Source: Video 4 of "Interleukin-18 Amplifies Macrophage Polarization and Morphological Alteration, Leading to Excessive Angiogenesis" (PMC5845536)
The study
The authors treat a mouse macrophage-like cell line (RAW264.7) with cytokines, co-culture it with a mouse brain endothelial cell line (b.End5), and test how the treated macrophages affect the formation of tube-like structures in vitro, a model of angiogenesis.

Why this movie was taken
It is one of a set of live recordings comparing macrophages left untreated or pre-treated with IL-10, IL-18 or both. Here, as the printed label says, the macrophages had IL-18 alone (100 ng/mL in the paper's standard 24 h treatment). Endothelial cells (6.0 × 10^5) carry the green membrane dye PKH67 and macrophages (1.5 × 10^5) the red dye PKH26; both were placed on Matrigel in a 35-mm dish at 37°C. The dyes mark cell identity, not activity. A grey cell-outline layer is also visible but is not described in the paper. Single panel, widefield fluorescence microscope, original magnification 200×, z-stacks every 10 min over 16 h; clock printed. Scale bar probably 50 µm (given for the related still figures).

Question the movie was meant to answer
How do IL-18-treated macrophages and endothelial cells behave over time when cultured together on Matrigel?

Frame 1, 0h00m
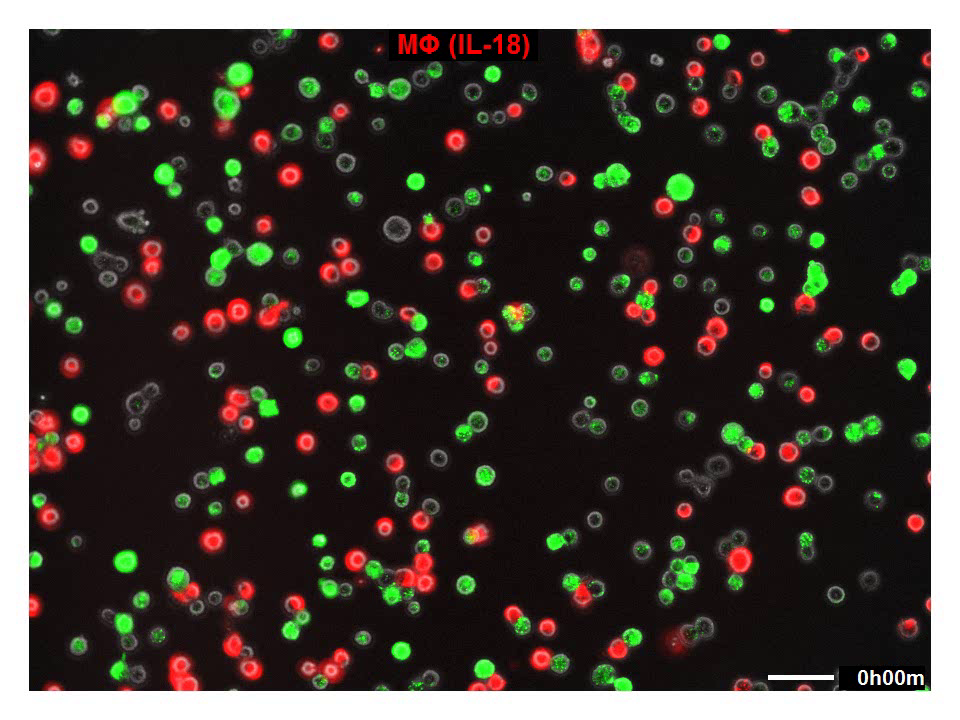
Two cell types that meet in growing vessels have just been placed together on Matrigel, a basement-membrane gel rich in laminin and collagen IV. On such gels, brain endothelial cells like b.End5 typically attach through integrins, spread, pull on the matrix and one another, and join through cadherin junctions into cords that enclose cell-free meshes. Macrophages can influence this by secreting growth factors and proteases or by touching endothelial cells directly. Here the RAW264.7 macrophages were pre-treated with IL-18 alone, so the test is whether they join, help, ignore or disrupt the network; judging IL-18's effect needs the companion recordings.

At the start the culture is unorganised. Nearly all cells are still round, as expected of cells newly in suspension, and they lie singly or in small clumps with no cords between them. PKH26-labelled macrophages are interspersed among PKH67-labelled endothelial cells, and some already touch, probably through chance settling. PKH67 ranges from whole-cell labelling to scattered puncta, which probably reflects uneven dye uptake and internalised membrane. Many outlined cells carry little or no dye; since endothelial cells were plated four to one, most are probably weakly stained b.End5, though their identity is uncertain.

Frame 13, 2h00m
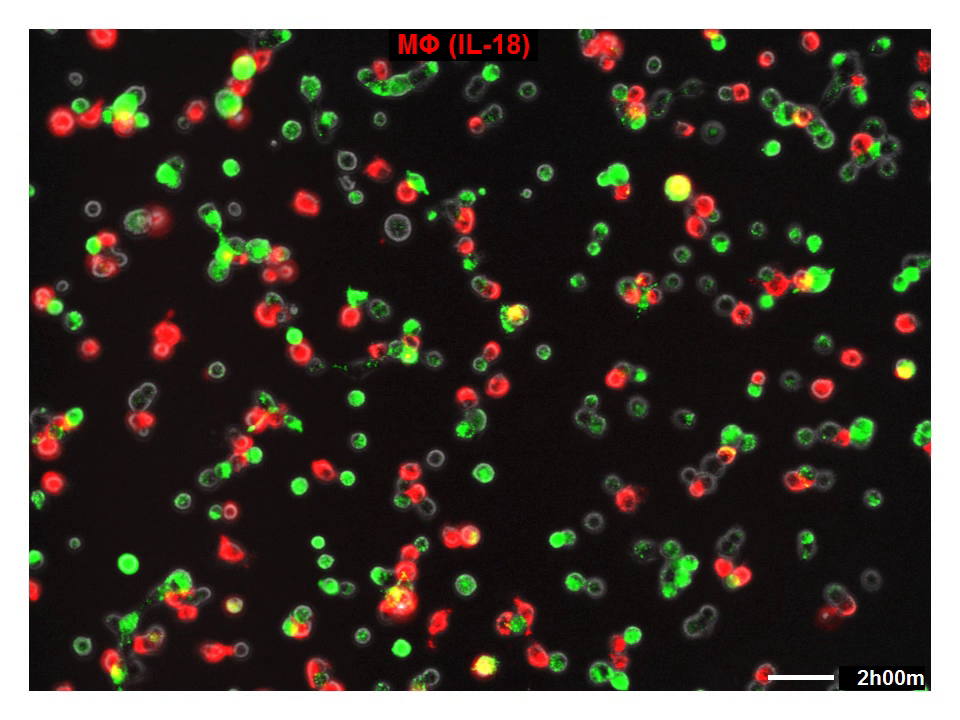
The macrophages are the more mobile partner so far: many crawl between neighbouring frames while most endothelial cells stay near where they settled. PKH26-labelled cells lose their smooth round outline, become angular or pointed, and gather against endothelial cells and one another, so mixed clusters are now commoner. Random crawling plus adhesion could explain this as well as attraction to endothelial signals.

A minority of endothelial cells have begun to spread, probably as integrins grip the laminin-rich gel and actin drives protrusion. One sends a thin process to a neighbouring clump, joining it by 2 h; another flattens into a long, faintly stained strand, and a short curved row has formed. Most b.End5 remain round, and no meshes exist yet.

Dye overlap has increased. On one large endothelial cell it appears by 0h40m, recedes, then returns to cover the cell, which fits a macrophage moving over or under it. Other double-labelled cells could reflect engulfment or dye transfer; these widefield images cannot distinguish them.

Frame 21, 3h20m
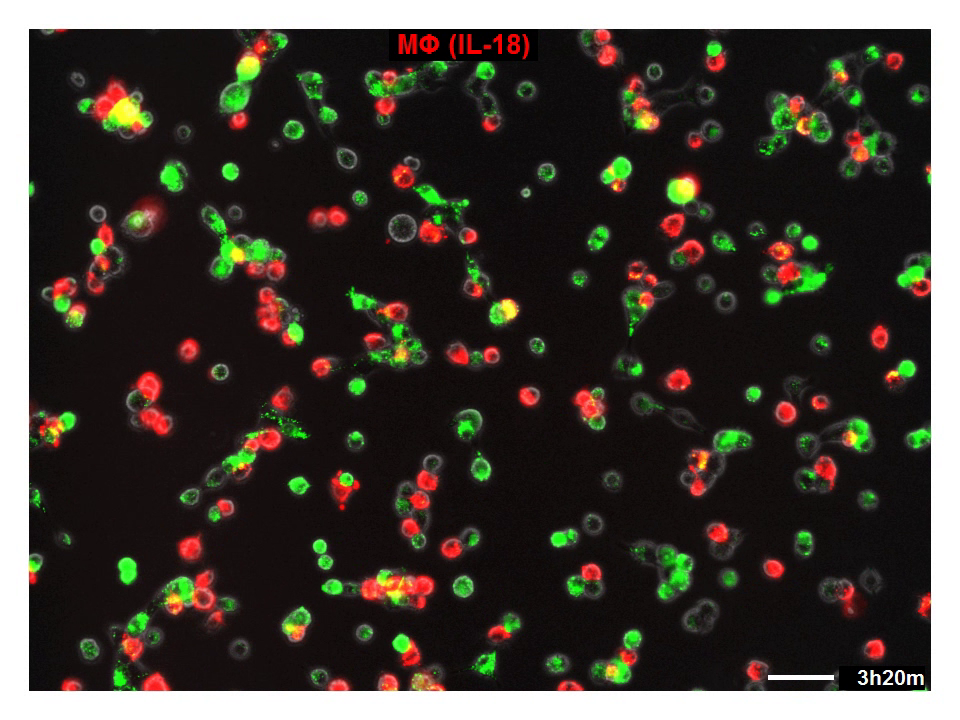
Endothelial spreading is now catching up with macrophage crawling, and the first short multicellular links are appearing. Several b.End5 cells that were round at 2h have become flattened, tapered or spindle-shaped. In one mixed cluster, an endothelial cell extends a thin process toward a neighbour below it, while nearby two weakly stained cells stretch toward each other. Such links probably combine actin-driven protrusion, integrin grip and tension through the gel, but force and junctions are not visible here. Many b.End5 stay round, and no closed mesh exists.

The macrophages keep changing shape and partners, yet some contacts last. One meets a small round endothelial cell by 2h10 and still holds it at 3h20, with the PKH67 cell remaining distinct, which fits adhesion better than completed engulfment. A larger macrophage-rich aggregate rearranges from a compact clump into a short row. Macrophages sit both on and beside the spreading endothelial cells, so they could be assisting extension or simply adhering; b.End5 also spread away from obvious macrophage contact.

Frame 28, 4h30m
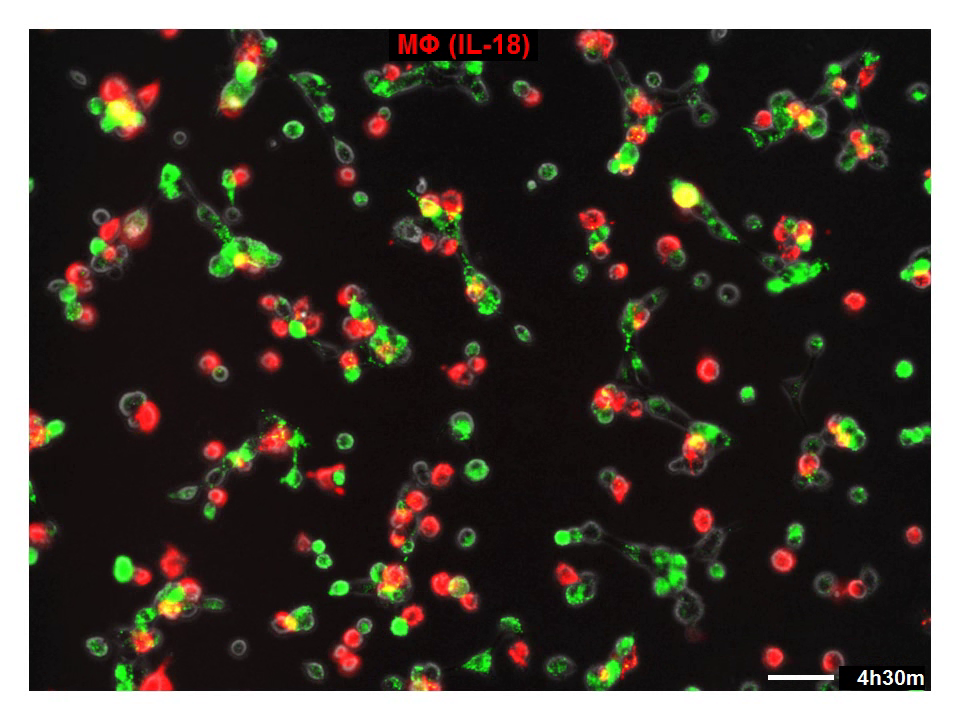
Endothelial cells are now linking separate clumps into short, sometimes branched cords. One b.End5 cell, already angular at 3h20, grows distinct spikes by 3h50, extends one of them as a thin process toward a mixed cluster and bridges the gap by 4h20. By 4h30 the bridge is shorter and thicker, which fits tension after attachment, although cell flow along the process could look similar. Elsewhere, stretched cells join clumps into a longer chain that includes the weakly stained pair noted at 3h20. No closed mesh exists, and many b.End5 remain round.

Macrophages sit at several junctions, including a branched one, but an endothelial clump also sends a long process to a distant neighbour without obvious macrophage contact along it. Direct contact therefore does not seem necessary for extension, though secreted factors remain possible. Macrophage attachment is mostly changeable: the macrophage-rich row loosens as some cells leave. The small endothelial cell met at 2h10 still has a macrophage on it at 4h30. The macrophage swings around it and changes shape, yet the endothelial cell shifts only about 7 µm in that time and keeps a distinct PKH67 signal, again favouring adhesion over digestion and showing that the hold moves it little.

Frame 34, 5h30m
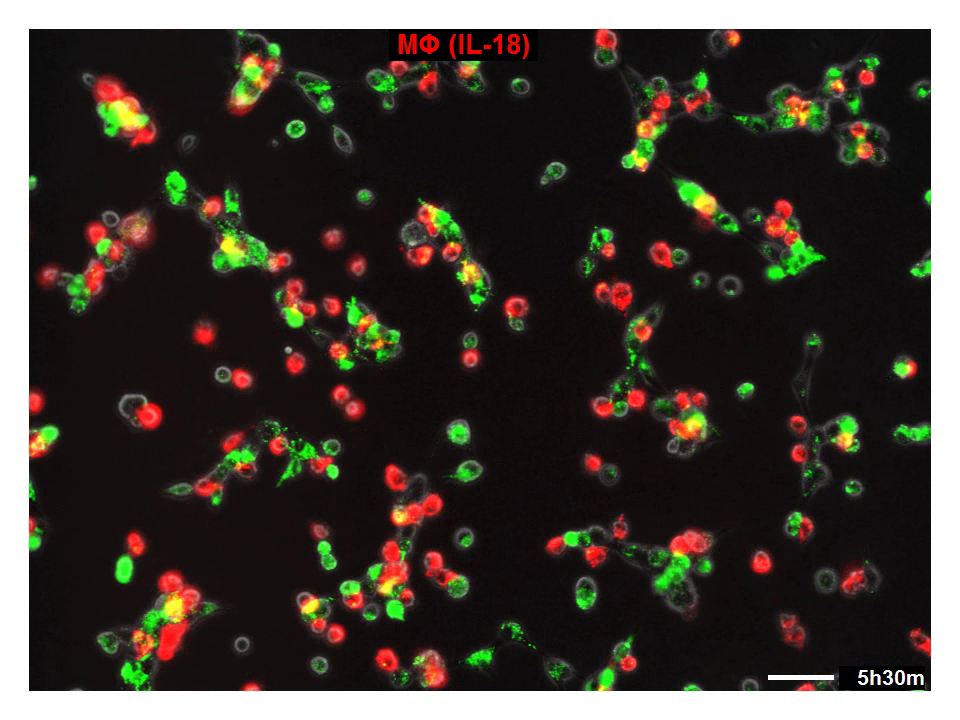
Endothelial cells are now connecting local cords into longer chains. In the upper right, a process from one mixed cluster reaches the branched cord. Just below it, the large b.End5 cell that macrophages had covered at 2h, still round at 4h00, has become elongated and lies end to end with smaller endothelial cells as a short spindle. Fine processes leave both ends of this spindle, and the upper one meets the cluster above by 5h30. These chains begin to outline gaps, but I see no closed mesh. A weakly stained, probably endothelial cell elongates between two mixed groups and forms a continuous column by about 5h10. Elsewhere, a thin cord thickens and becomes more compact, consistent with tension after attachment or cells flowing into the link.

Macrophages remain transient partners. The one holding the small endothelial cell moves aside by 4h50, keeps a thin tether at 5h00, then detaches and crawls away. The endothelial cell remains round and PKH67-bright, strongly favouring reversible adhesion over engulfment; another macrophage contacts it soon afterward. Macrophages gather along the new column, but weakly stained cells span the link, so macrophages may reinforce or guide it without forming its main body.

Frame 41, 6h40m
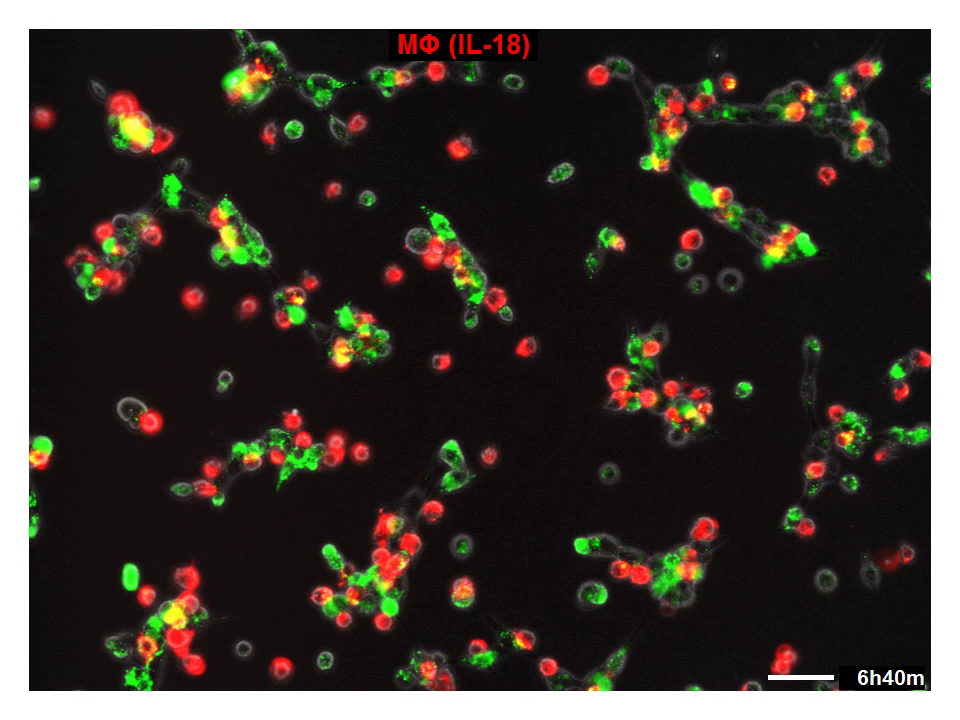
Endothelial cells are now consolidating their links, turning thin bridges into multicellular cords. In the upper right, the fine bridge between two mixed clusters becomes a broad column. The spindle below gains a separate, weakly stained cell that stretches into its lower gap at about 6h30, and by 6h40 the spindle and its neighbouring clump form one cord. Recruitment and cell flow along the first contacts, with actomyosin tension, probably drive this thickening. The two cords partly frame a gap, with only a thin process between them at one end, and I see no closed mesh. Links can also weaken: in the upper left, one end of a chain gains an elongated bridge, while macrophages that had spanned a gap lower in the chain move off, leaving at most a faint strand.

Near the macrophage-rich column, two PKH67-labelled cells draw together and touch by 6h30. Macrophages at its tip extend toward them around 6h00–6h20; one stretches alongside the link, then rounds up by 6h40. Weakly stained cells also span this gap, so macrophages may guide the link or simply crawl along it. Nearby, a lone endothelial cell that macrophages have touched repeatedly since about 4h00 is flanked by two at 6h00, and one overlaps it from about 6h20; engulfment remains unresolved.

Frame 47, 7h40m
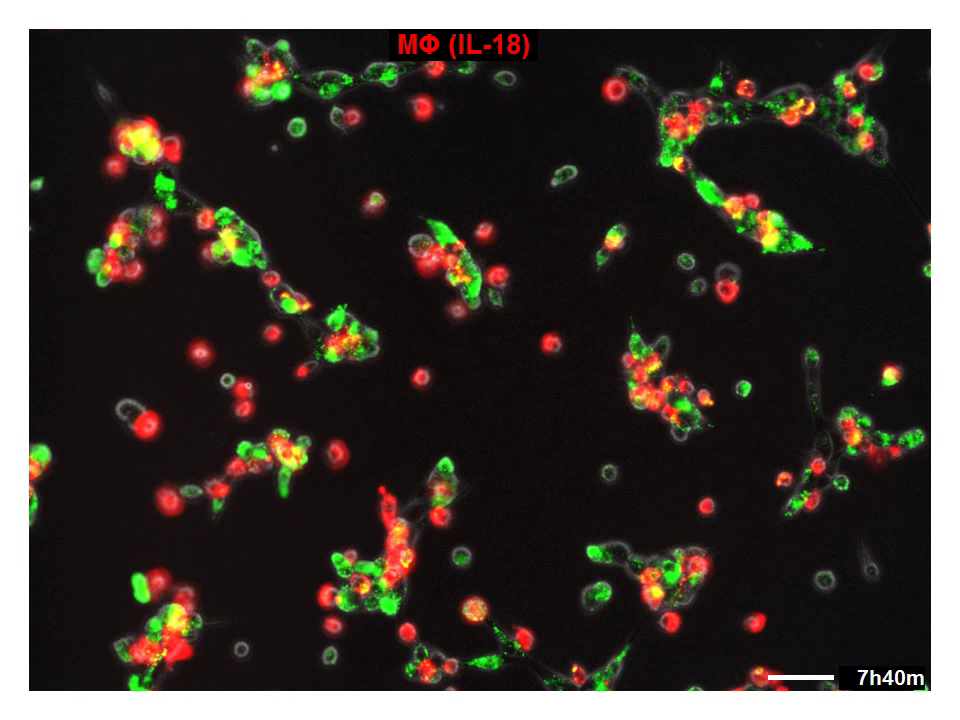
The endothelial network is tightening while links form or recover in places. In the upper right, the two cords draw together at one end into a continuous, open-sided arc, and the lower cord tapers to a fine process. Farther down on the right, an endothelial cell that had lain just beyond a branched cord is taken into it by about 7h00 and stretches, extending that branch. Meanwhile a two-lobed mixed cluster condenses, and the isolated central cord shortens from about 110 to 90 µm. Actomyosin tension and cell rearrangement probably drive this compaction, but no closed mesh exists.

The upper-left gap noted at 6h40 recovers: the faint strand thickens, with a macrophage in the link. Macrophages also pile into the central-left cord's knotted end, while another at the tall column's tip stretches and reorients without making a visible new connection. Contact therefore does not guarantee bridging.

Macrophages also pass between structures. Two small PKH26-labelled cells with PKH67 spots leave the two-lobed cluster by about 7h10; one turns back, and the other crosses open gel to the branched cord by 7h40. Their PKH67 may be endothelial membrane taken up or stuck on. The lone double-labelled cell now stays one round, mottled body; a macrophage lying over it explains this as well as engulfment or dye transfer.

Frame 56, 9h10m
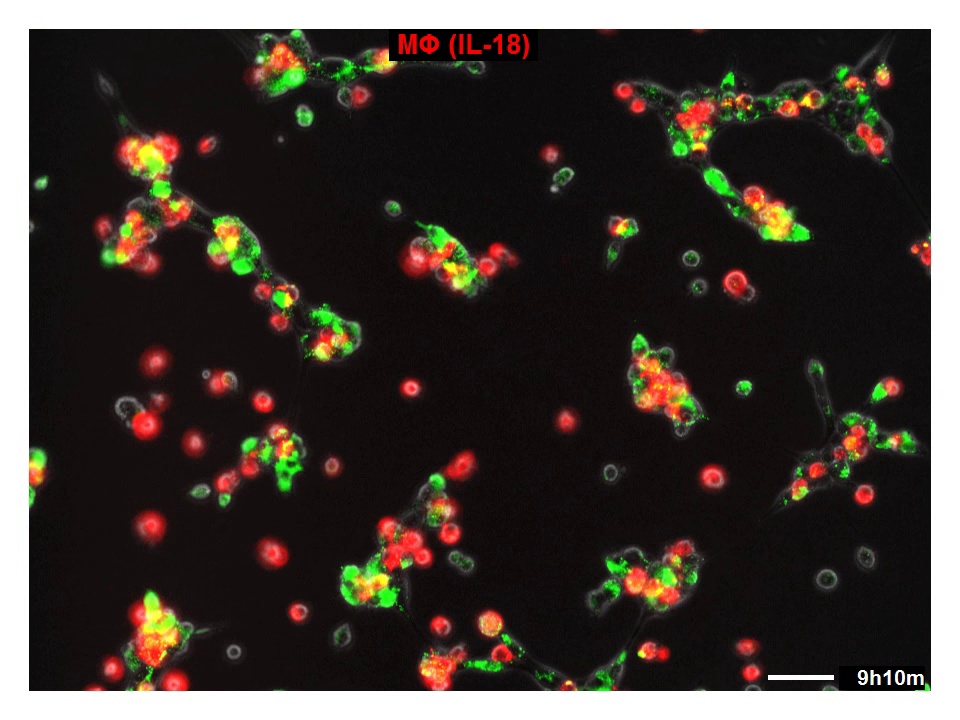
The endothelial cells are now mostly tightening the network they have, with little new branching. The two-lobed cluster becomes a compact oval, the free end of the upper-right arc draws back slightly, and the central cord shortens only a little further. Actomyosin contraction with stronger cell-cell adhesion probably drives this, as described before. Clumps can tighten faster than they connect, and I still see no closed mesh.

Some reach persists. By about 9h00 a faint process spans the gap of about 50 µm between the upper-left chain and the central-left cord, and the line from the tall column's endothelial base to the bottom cord, barely visible around 7h00, is now distinct. Whether they transmit force is unknown.

The macrophages remain changeable: the one at the column's tip leaves by 8h00, the macrophage row rounds into a loose clump, and many others wander singly through open gel. The small double-labelled one touches the branched cord's tip at 7h50–8h00 and leaves by 8h20. Others collect at the bottom cord's end.

The mottled lone cell separates at 8h20–8h40 into two adjacent, intact cells, a macrophage and a b.End5 with its own PKH67-spotted outline, before overlapping again, so this was contact rather than engulfment. Nearby, a lone weakly stained cell, round at 8h50, is two-lobed by 9h00, possibly an attempted division.

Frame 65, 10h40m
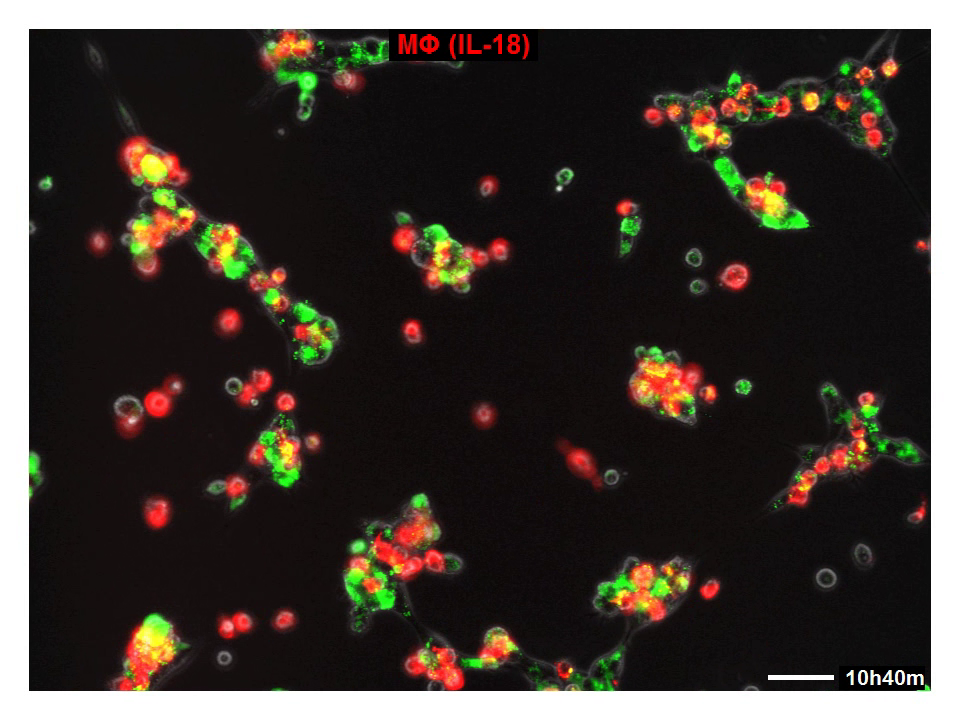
The endothelial cells are still compacting their network, but they keep and use a few long links. The tall column shortens and broadens, and the central cord rounds up. The process from the column's base to the bottom cord persists and looks firmer by 10h40, and the bottom cord also stays tied to the clump on its other side. Together these make an open arc that has withstood the compaction around it, so these links probably bear tension. I see no closed mesh.

Below the upper-left chain, the faint process seen at 9h00 becomes a route. Between 9h30 and 10h00 a PKH67-spotted endothelial tip pushes up along it from the central-left cord, cutting the unlabelled gap from about 50 to 20 µm, and a pale strand spans the remainder to 10h40. A macrophage leaves the chain's end around 10h10 and moves along this line to the cord's tip by 10h40, after the endothelial tip had advanced, so it probably followed the process as a track.

At the right-hand branched cord, an endothelial cell held on a thin stalk, with a macrophage on its outer end, is drawn in until it joins the cord, while the pale arm beside it shortens. Macrophages also line up along this cord and the upper-right arc, so cords probably guide macrophages at least as much as the reverse. Many still wander alone.

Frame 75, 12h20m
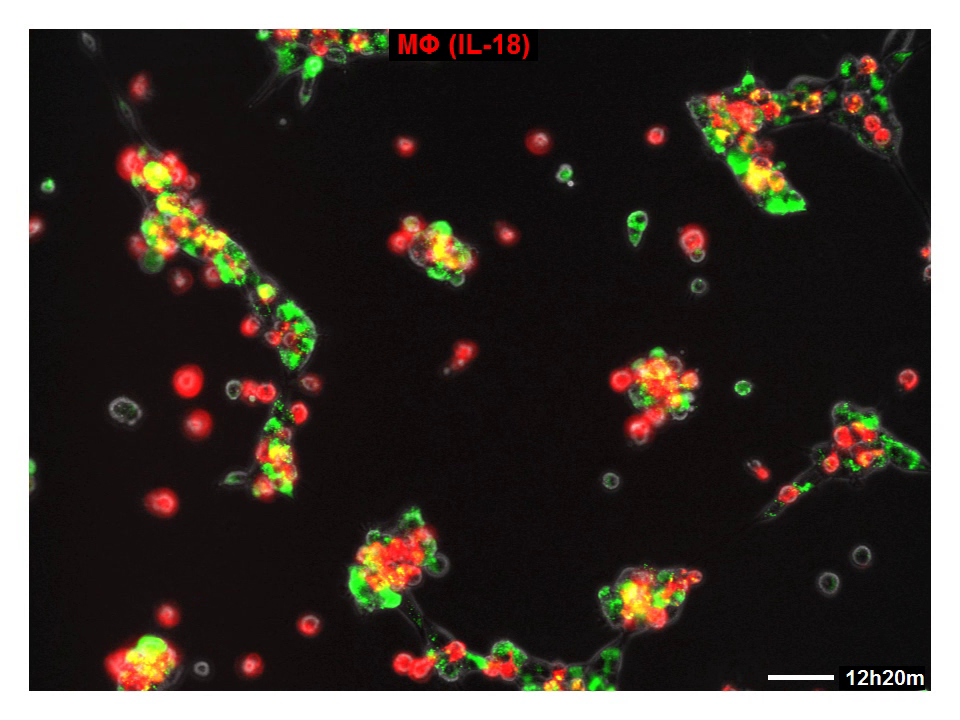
The endothelial cells are consolidating the link across the left-hand gap while still contracting elsewhere. The central-left cord, already pointed at 10h40, slims into a tapered column as PKH67-labelled cells line up behind its tip, and the chain's end above also becomes pointed. The labelled ends stay roughly 15–25 µm apart without closing steadily, but the pale strand between them persists and looks broader by 12h20. Traction along it probably aligns and draws the two cords, though a firm junction is not resolved. Macrophages gather at the strand: a small one carrying PKH67 spots crawls in from open gel, sits in the gap from about 11h40 to 12h10, then shifts aside while the strand remains. The strand predates it, so this macrophage may have assisted but did not found the link.

Compaction continues elsewhere: the tall column becomes a rounded clump but keeps its process to the bottom cord, and the upper-right arc's lower arm shortens and thickens. In the right-hand branched cord, macrophages concentrate near the junction, and the lower arm stays extended with one or two still along it, so endothelial adhesion and macrophage contact cannot be separated there. I still see no closed mesh.

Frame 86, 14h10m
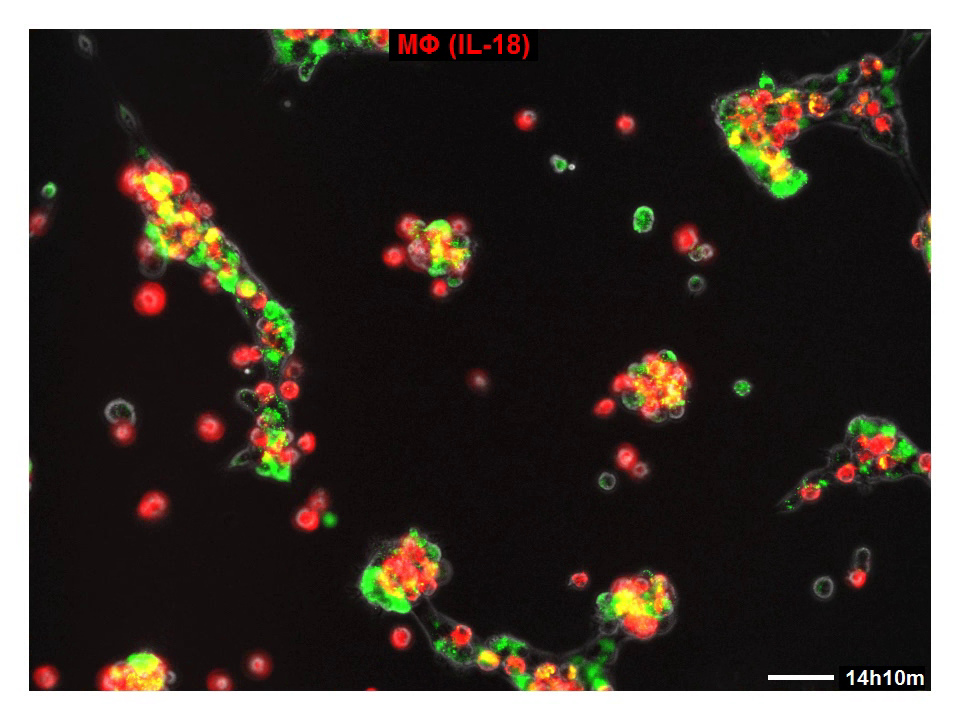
The endothelial cells now hold the link across the left-hand gap while the rest of the network contracts. The upper-left chain and central-left cord stay joined by a pale, weakly stained bridge, in which PKH67 spots appear by 14h10, and the bend between them straightens, as expected if the link bears tension. Macrophages cluster around the bridge but swap places while it persists, so none seems to be a fixed support.

Elsewhere, the former tall column loses its pointed top and rounds up but keeps its process to the bottom cord. The clump at that cord's other end rounds too, and the upper-right arc's lower arm shortens, so cohesion is probably overtaking spreading.

A macrophage also moves off the former column. A PKH67-bright body appears at that clump's edge by 13h00 beside it; a second macrophage arrives from the open gel by 13h30, and the trio moves toward the central-left cord. The body, an endothelial cell or fragment, stays distinct, suggesting carriage by adhesion rather than engulfment. I see no closed mesh.

